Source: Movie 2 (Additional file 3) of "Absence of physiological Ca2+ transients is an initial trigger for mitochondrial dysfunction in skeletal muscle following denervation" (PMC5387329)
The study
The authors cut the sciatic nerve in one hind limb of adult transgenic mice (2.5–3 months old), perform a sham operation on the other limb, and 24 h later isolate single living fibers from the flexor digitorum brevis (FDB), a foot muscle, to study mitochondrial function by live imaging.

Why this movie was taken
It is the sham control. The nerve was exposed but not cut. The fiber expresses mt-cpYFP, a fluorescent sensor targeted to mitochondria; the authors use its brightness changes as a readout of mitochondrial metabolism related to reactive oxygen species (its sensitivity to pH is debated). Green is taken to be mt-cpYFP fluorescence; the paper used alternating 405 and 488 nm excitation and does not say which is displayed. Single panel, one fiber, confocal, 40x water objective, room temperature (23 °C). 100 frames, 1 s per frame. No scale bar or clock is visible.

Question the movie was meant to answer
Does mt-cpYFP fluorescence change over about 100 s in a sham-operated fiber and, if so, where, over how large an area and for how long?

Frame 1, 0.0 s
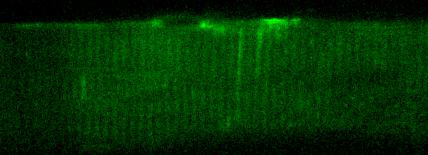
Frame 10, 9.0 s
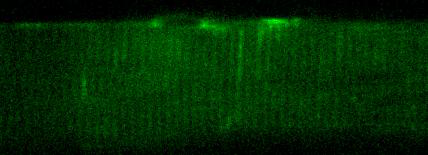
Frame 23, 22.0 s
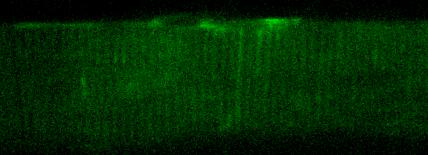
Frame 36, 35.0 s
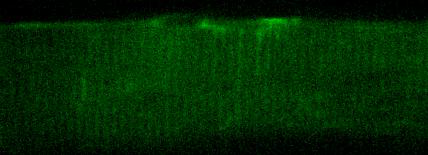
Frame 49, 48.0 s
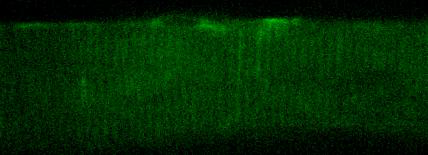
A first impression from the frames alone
Two rows bright at the start fade, then rejoin the large flash at the same place and depth limit. Seen in the close-ups: the pair stands out from 0 to about 22 s and is lost in the background by 25 s. At 61-62 s two of the later-recruited rows of the large event lie at the same positions along the fiber, and their inner ends reach about the same depth as the pair did. Inference: the same mitochondria may have been recovering from an earlier, smaller event and then flashed again within a larger group, so coupling size would vary between events while the inner limit stays fixed. Alternatively, the pair simply holds more mitochondria or sensor. The notes did not link the two.

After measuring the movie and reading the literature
Two dimming mitochondrial rows later join large flash
In one control mouse muscle fiber, two neighbouring rows of mitochondria that were slightly bright at the start dimmed at about 24 s and brightened again at 60-62 s as late members of a much larger flash; whether the first brightness was itself a flash cannot be tested because its start was not recorded.

The test that would settle this finding, seeing the first event start, cannot be run: the two rows are already bright at frame 1. What follows concerns one pair of rows in the only sham movie.

Mitochondria in muscle lie in transverse rows, and groups of them flash together in mt-cpYFP. The two rows are real and are the same rows early and late: x = 115.4 and 123.5 px, then 115.9 and 123.0, with rows 8.5 px apart and little drift. The whole fiber dims early, so I compared rows: this pair loses 17%, the 12 others at that depth 7-13%. The pair stays 10-16% above its neighbours until about 20 s and then drops, centred on 24 s; a step fits better than a line or an exponential, which argues against bleaching. The rows do not vanish but become ordinary.

At 59-62 s they brighten again, after rows at x 89-107 have started. They are late recruits. Position alone does not link the events: the chance of one of ten early patches lying in the territory is about 54%.

The depth claim is weaker. The early excess fills only the inner part of the rows (y 47-64), whereas the flash starts at the surface and reaches y 70-72. The shared end is where the vertical rows end at rest, so it is anatomy rather than a functional limit.

I favour a weak flash already under way at frame 1 (about 55%). Against it, the excess is only 21% of the later rise, and sham recurrence is rare in the paper. A local change that is not a flash remains possible; cause and coupling are untested.

Repeated onsets occur in 3 of 4 other movies, all denervated. I tested whether small events are followed by larger ones containing them. This is clear in 1 of 4 recurring patches: in the CsA-treated fiber three events keep one extent along the fiber and the fourth is larger. In movie 4 the second event is displaced rather than simply larger, and movie 1 events shrink or shift. This weakens an earlier estimate.

The paper counts recurrence (Fig. 4) but does not describe this pair; its sham panels in Figs 1-3 merge all events. The nearest paper, PMC2946926, already reports repeated flashes of the same clusters within stable, network-defined limits, with identical successive shapes. What is left is a single, incompletely recorded case that may depart from that rule.

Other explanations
1. Structural brightness (more mitochondria or sensor) plus bleaching, about 15%. FOR: the pair keeps a contrast of 7-15 when quiet, and the whole fiber dims about 11% in 12 s. AGAINST: equally bright or brighter rows (x about 161-178) have early/quiet 1.11-1.14 against 1.21, and the fade is step-like.
2. A local change in pH or redox state that is not a flash, or a focus change, about 25%. FOR: small amplitude, unseen onset, and about ten discrete patches fade early. AGAINST: two adjacent rows fall in step while neighbours and row positions stay stable. Cannot be excluded without both excitation channels.
3. The early event primed or caused the large flash, about 5%. AGAINST: the pair had been quiet for about 30 s and was recruited after the starting rows; with ten early patches and a territory of 7.5% of the fiber, the chance that at least one falls inside is about 54% (assumes independent random placement).
4. Row misalignment: excluded (offset no more than 0.5 px for 8.5 px spacing).

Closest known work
Nearest: PMC2946926 (opened). Mouse muscle fibers; one cluster can flash several times in 3 min; units have stable, well-defined boundaries set by the mitochondrial network, from single mitochondria to clusters. Same: recurrence, row-shaped units, anatomical limits. Differs: successive flashes are described as identical in shape. Left as new: only the possibility that a part-row event is followed by a much larger one containing it, which is inferred here and clear in 1 of 4 recurring patches elsewhere.
PMC5387329 (source, opened): recurrence counts only.
PMC4589561 (passages): linear and lamellar flashes along one or several Z-lines; recurrence not seen in the passages read.
PMC3981180 (passages): pH flashes in HeLa cells recur at one location; spread depends on fusion/fission proteins.
PMC8304904 (passages): CypD changes flash area in myofibers.
PMC4178183 (passages): longitudinal columns and limited networks; no flash result found.
PMC4506073 (abstract only).

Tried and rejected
Drift, repeated frames, saturation: no problem. Row misalignment: rejected. Uniform bleaching: explains the fiber-wide dimming, not the excess. Exponential tail: fits worse than a late step. Shared functional depth limit: not accepted. Causal link from position: not accepted.
Nesting in other movies: a check suggested it in movie 4 (0.96 contained with one late baseline, 0.73 with separate baselines). Repeated with each event's own baseline and three thresholds, it does not hold there: overlap of the first two events is 0.92, 0.79 and 0.64, and at half maximum the second is displaced (x 68-206 to 101-241). In both movie 1 patches events shrink at fixed thresholds (12,804, 9,541, 6,531 px and 17,695, 13,449, 8,065 px) and shift at half maximum. My earlier statement that movies 3 and 4 both give clear support is withdrawn; only movie 3 does, for one event.

